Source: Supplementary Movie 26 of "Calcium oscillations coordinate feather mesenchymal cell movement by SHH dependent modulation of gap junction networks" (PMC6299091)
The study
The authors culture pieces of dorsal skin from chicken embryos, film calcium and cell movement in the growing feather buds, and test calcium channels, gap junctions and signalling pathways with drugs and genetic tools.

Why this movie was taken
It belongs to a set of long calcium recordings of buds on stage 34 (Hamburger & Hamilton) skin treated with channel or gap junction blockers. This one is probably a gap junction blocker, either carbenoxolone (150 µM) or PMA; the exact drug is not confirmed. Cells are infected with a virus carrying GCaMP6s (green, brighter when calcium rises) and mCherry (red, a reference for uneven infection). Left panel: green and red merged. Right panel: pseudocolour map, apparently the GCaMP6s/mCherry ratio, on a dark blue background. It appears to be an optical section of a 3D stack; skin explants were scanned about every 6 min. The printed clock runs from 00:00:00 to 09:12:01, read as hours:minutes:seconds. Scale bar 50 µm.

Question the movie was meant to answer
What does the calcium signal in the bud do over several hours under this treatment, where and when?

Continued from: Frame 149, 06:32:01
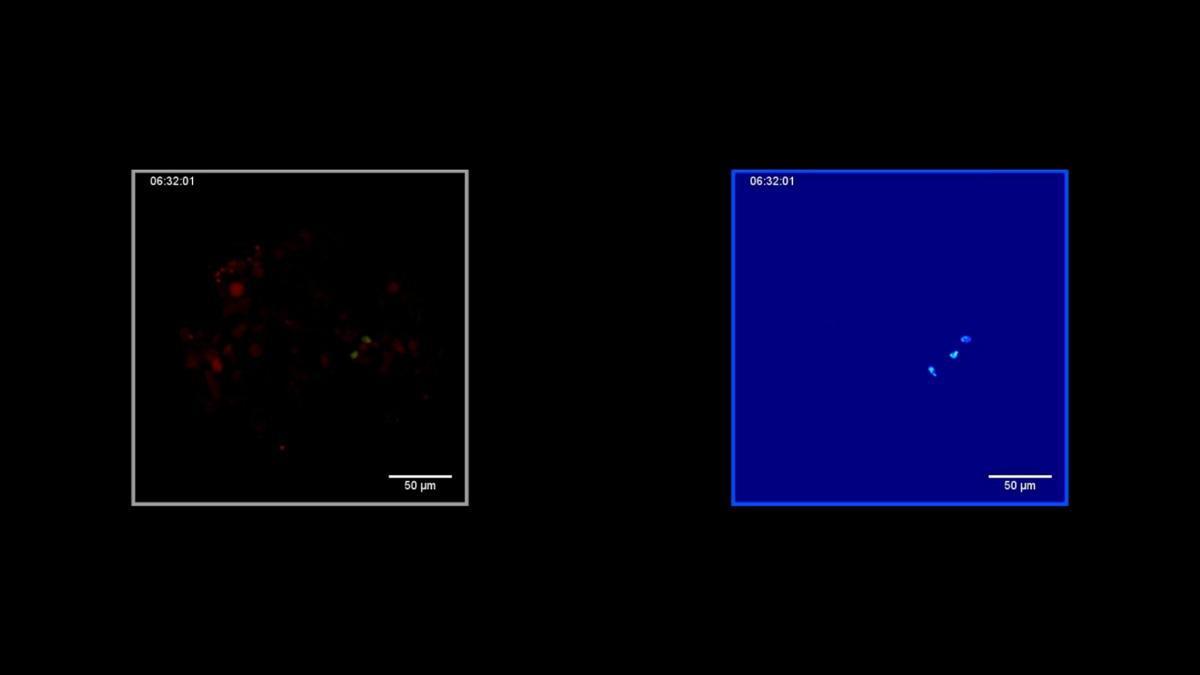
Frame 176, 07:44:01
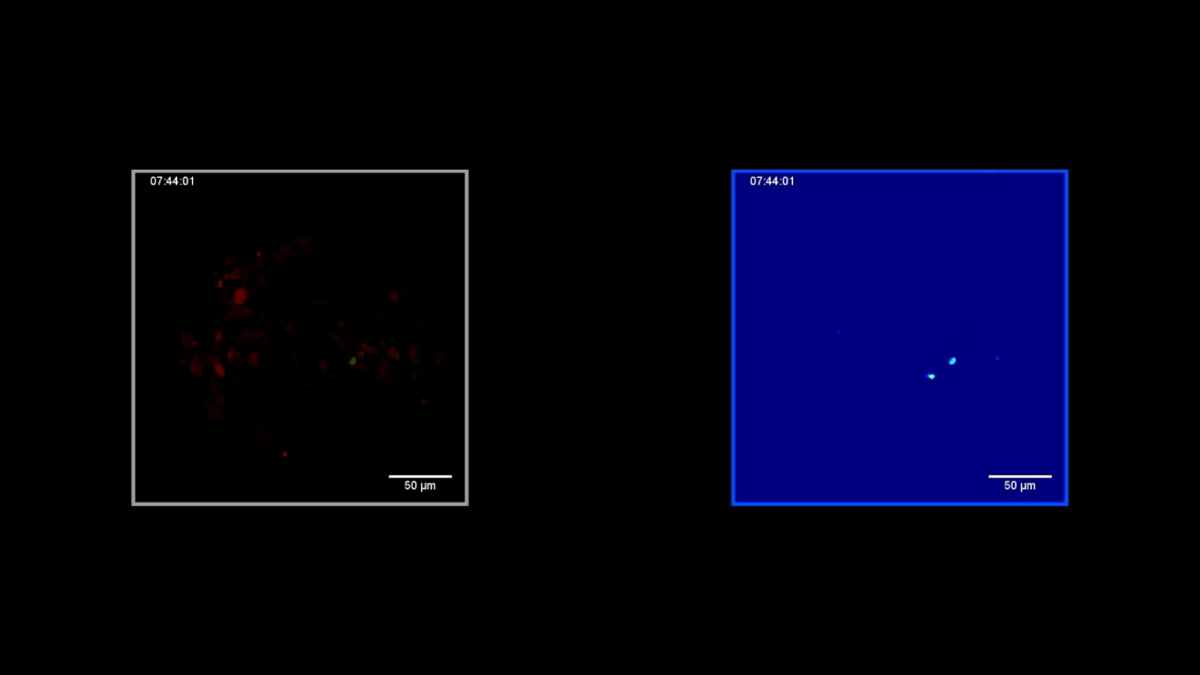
The right-flank calcium group is breaking up into cells with separate timing, so raised calcium in one does not hold its neighbours up. The second cell weakens by 06:40 and is back at rest by 06:56, with mCherry still at its position, so a calcium fall is more likely than loss of the cell. The cell about 15 µm away, the one that pulsed at 04:24, stays raised at a nearly constant level through 07:44, almost two hours in all. That probably reflects continued entry or slow clearance; stress is possible, but the cell remains intact. At 07:44 a labelled cell between these two begins to brighten faintly.

The third, inner site persists, and its ratio peaks near 07:20. Faint GCaMP6s now appears there with little mCherry, so some calcium signal is probable, though its ratio is exaggerated. A fourth, weak site appears from 06:48 beside an outer mCherry-positive cell, shows faint GCaMP6s by 07:04 and persists dimly. In the left half, the small speck returns briefly around 07:04 with faint GCaMP6s.

Independent cells under poor coupling would fit, but so would patchy activity in coupled tissue. The 4–6 µm shift toward the lower side of the section is widespread, suggesting drift.

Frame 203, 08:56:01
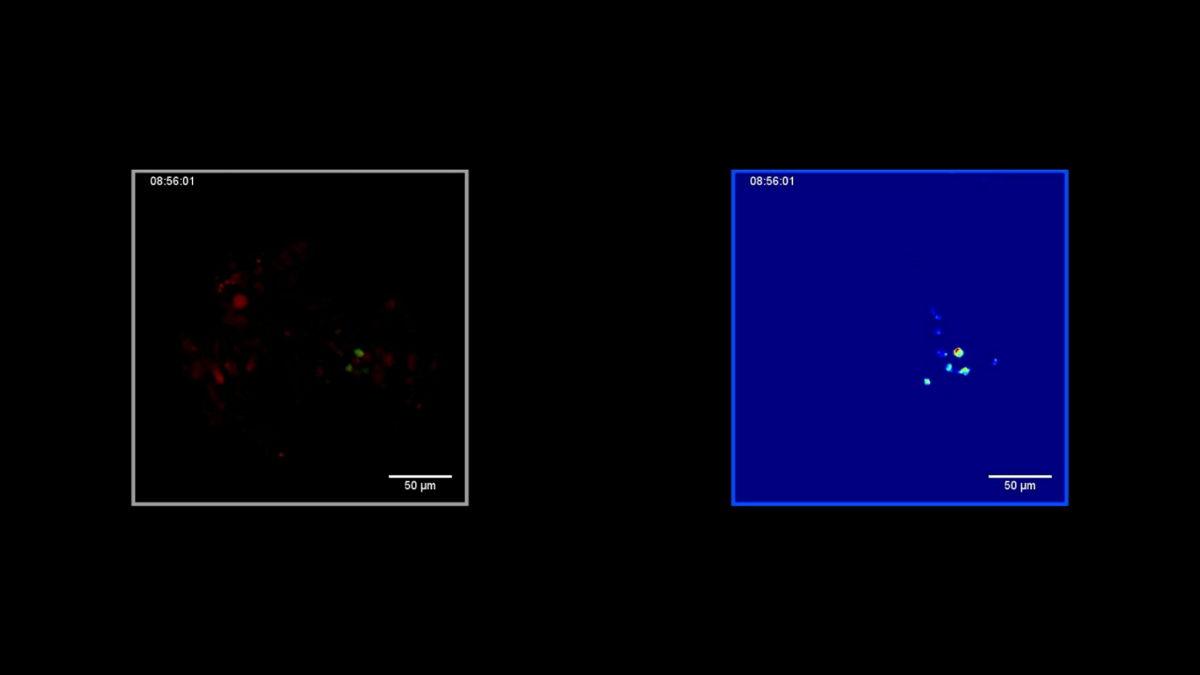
The right flank now produces this section's widest calcium event, recruiting a group of cells between 08:40 and 08:56. Before that it was winding down: one cell about 9 µm from the long-active cell pulsed at 07:52 and was at rest by 08:08, and the inner site had faded by 08:40. By 08:48 the cell about 15 µm from the long-active cell fires again; it is the same cell that was raised from 06:00 to 06:48, and by 08:56 its GCaMP6s clearly exceeds the long-active cell's. A poorly labelled site about 13 µm away joins by 08:56, with a high ratio but modest GCaMP6s. The inner site recovers, and a chain of weaker sites extends toward the upper side, so the mapped group spans about 55 µm. The farthest part of the chain shows almost no GCaMP6s, so sites with visible GCaMP6s span nearer 40 µm. Most mCherry-positive cells stay in place, so a focus shift alone is unlikely.

Such grouped onset suggests a shared trigger, perhaps secreted ATP or residual gap-junction coupling, though the sampling is too coarse to show a travelling wave. The long-active cell hardly changes as its neighbours fire, so a step in its calcium is not the visible trigger. The left half of this section stays quiet. Labelled cells drift about 5 µm toward the lower side.

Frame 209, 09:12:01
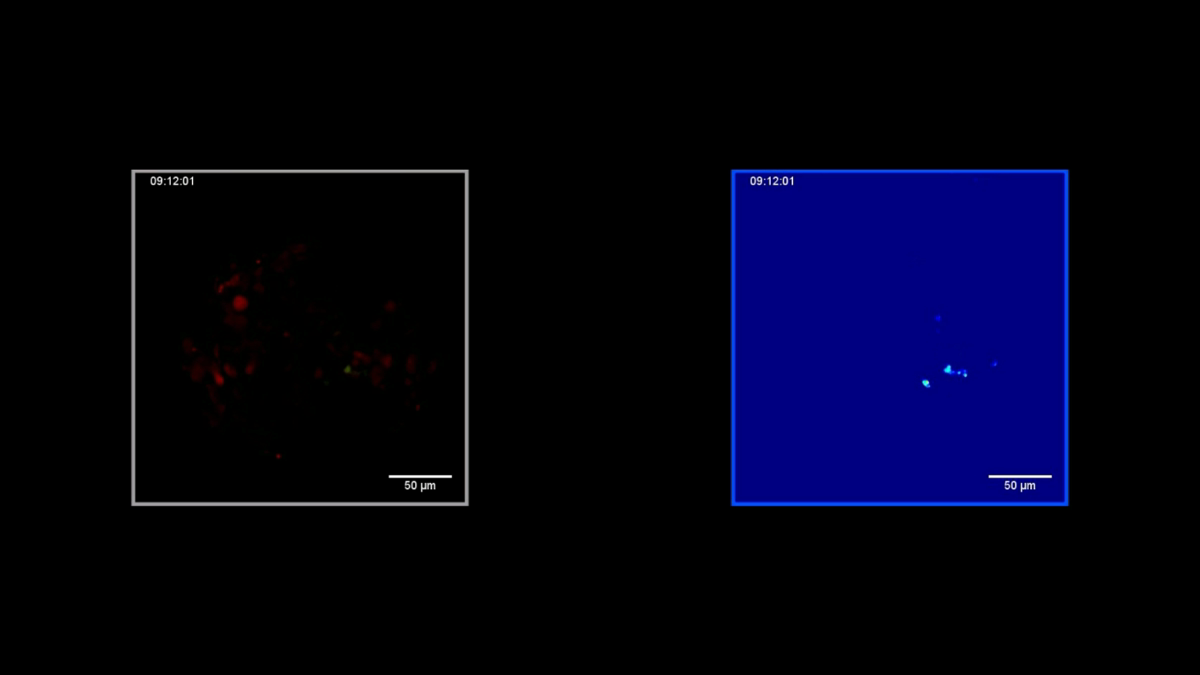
The right flank's group event is brief: the strongest cell returns to rest within 16 minutes, while the two longer-lived sites stay raised. That cell loses about half its GCaMP6s by 09:04 and is at background by 09:12. mCherry is still visible there, so calcium was probably pumped out or re-stored rather than the cell being lost. The poorly labelled second site weakens to scattered specks but has not cleared, and the chain toward the upper side nearly vanishes. This overlapping decline would fit a short shared stimulus, perhaps a pulse of ATP, though similar clearance after separate triggers would also fit. If the drug is carbenoxolone, which also blocks pannexin-1 channels (PMC6356688), that ATP route would be weakened too.

The cell raised since about 05:52 persists for some 3.3 hours at a nearly constant level, so it probably has slower clearance or continuing entry. It could be feeding its neighbours a signal, but that is a guess.

The movie ends with calcium activity late, local and mostly short-lived, and the left half of this section quiet. Companion side views of this bud show other active cells, one near the top and one on the left, so the quiet applies to this plane. Sparse firing fits reduced coupling, but one bud cannot assign it to the drug.

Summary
In a feather bud, mesenchymal cells raise calcium through membrane channels and internal stores. Connexin-43 gap junctions are thought to coordinate these rises as the bud elongates. Here, in a section across the dome, mCherry marks a mosaic of infected cells, and for over three hours none shows a convincing whole-cell GCaMP6s rise. A marginal ratio site flickers until about 05:04, but it hugs the outside of one bright cell where neither reporter is visible, so it is probably a ratio error.

From 03:28 one right-flank cell flickers, pulses at 04:24 and rests by 04:40. The same cell rises again from about 05:52, after a dim patch beside it, and stays raised for about 3.3 hours. A neighbour 15 µm away is active from 06:00 to 06:48 and again at 08:48–09:04, when a group up to 55 µm wide joins and then largely subsides, probably through calcium clearance. The left half shows only tiny, weak specks. Labelled cells drift first toward one side of the section, then back past their starting point. Total mCherry falls by more than half, from bleaching, focal change or cell loss, so late ratios need caution.

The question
The movie answers this partly. In this section, activity is late, sparse and local to the right flank. One cell is active at 04:24, three sites at 06:32, and the mapped area peaks near 390 µm² at 08:56. GCaMP6s visible in the merge supports the main rises independently of the ratio, which misses weak ones.

A companion bud from the same series, probably the untreated one, also starts nearly quiet but lights up across its core within about 80 minutes, reaching roughly 15,000 µm². The contrast fits a strong block of spreading activity, but it is one bud each, the drug is unconfirmed, and colour scales may differ. Carbenoxolone also blocks store release by IP3 and depolarises mitochondria in endothelium (PMC9328419), so silence need not mean closed gap junctions. Eight-minute sampling could miss fast waves, and side views of this bud show active cells outside this plane. Elongation cannot be judged here.

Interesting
1. One right-flank cell pulses, recovers, then stays raised for about 3.3 hours while its neighbours pulse and recover. Its level stays flat when they fire. It could be an excitable cell, a local signal source or a stressed cell with poor clearance. I am fairly sure of the identity and persistence, unsure of the cause. Faster imaging with a death dye, or ablating that cell, would test this.

2. Right-flank cells fire as a group around 08:48–08:56, including one that had fired before. Under gap junction block, this could mean secreted ATP or residual coupling, though carbenoxolone also blocks pannexin-1, a route for ATP release (PMC6356688). My confidence is moderate in the grouping, low in the mechanism. Apyrase or P2 receptor blockers, and measuring coupling by dye transfer or photobleaching recovery, would separate them.

3. A left-flank profile compacts from about 18 to 11 µm between 04:48 and 06:32, brightens, and stays round until 09:12 without dividing. So long a round phase argues against ordinary mitosis; loss of adhesion, drug stress, or a cell entering the section remain. My confidence is low. Full 3D tracking with membrane, mitotic and caspase markers, against vehicle controls, would tell.

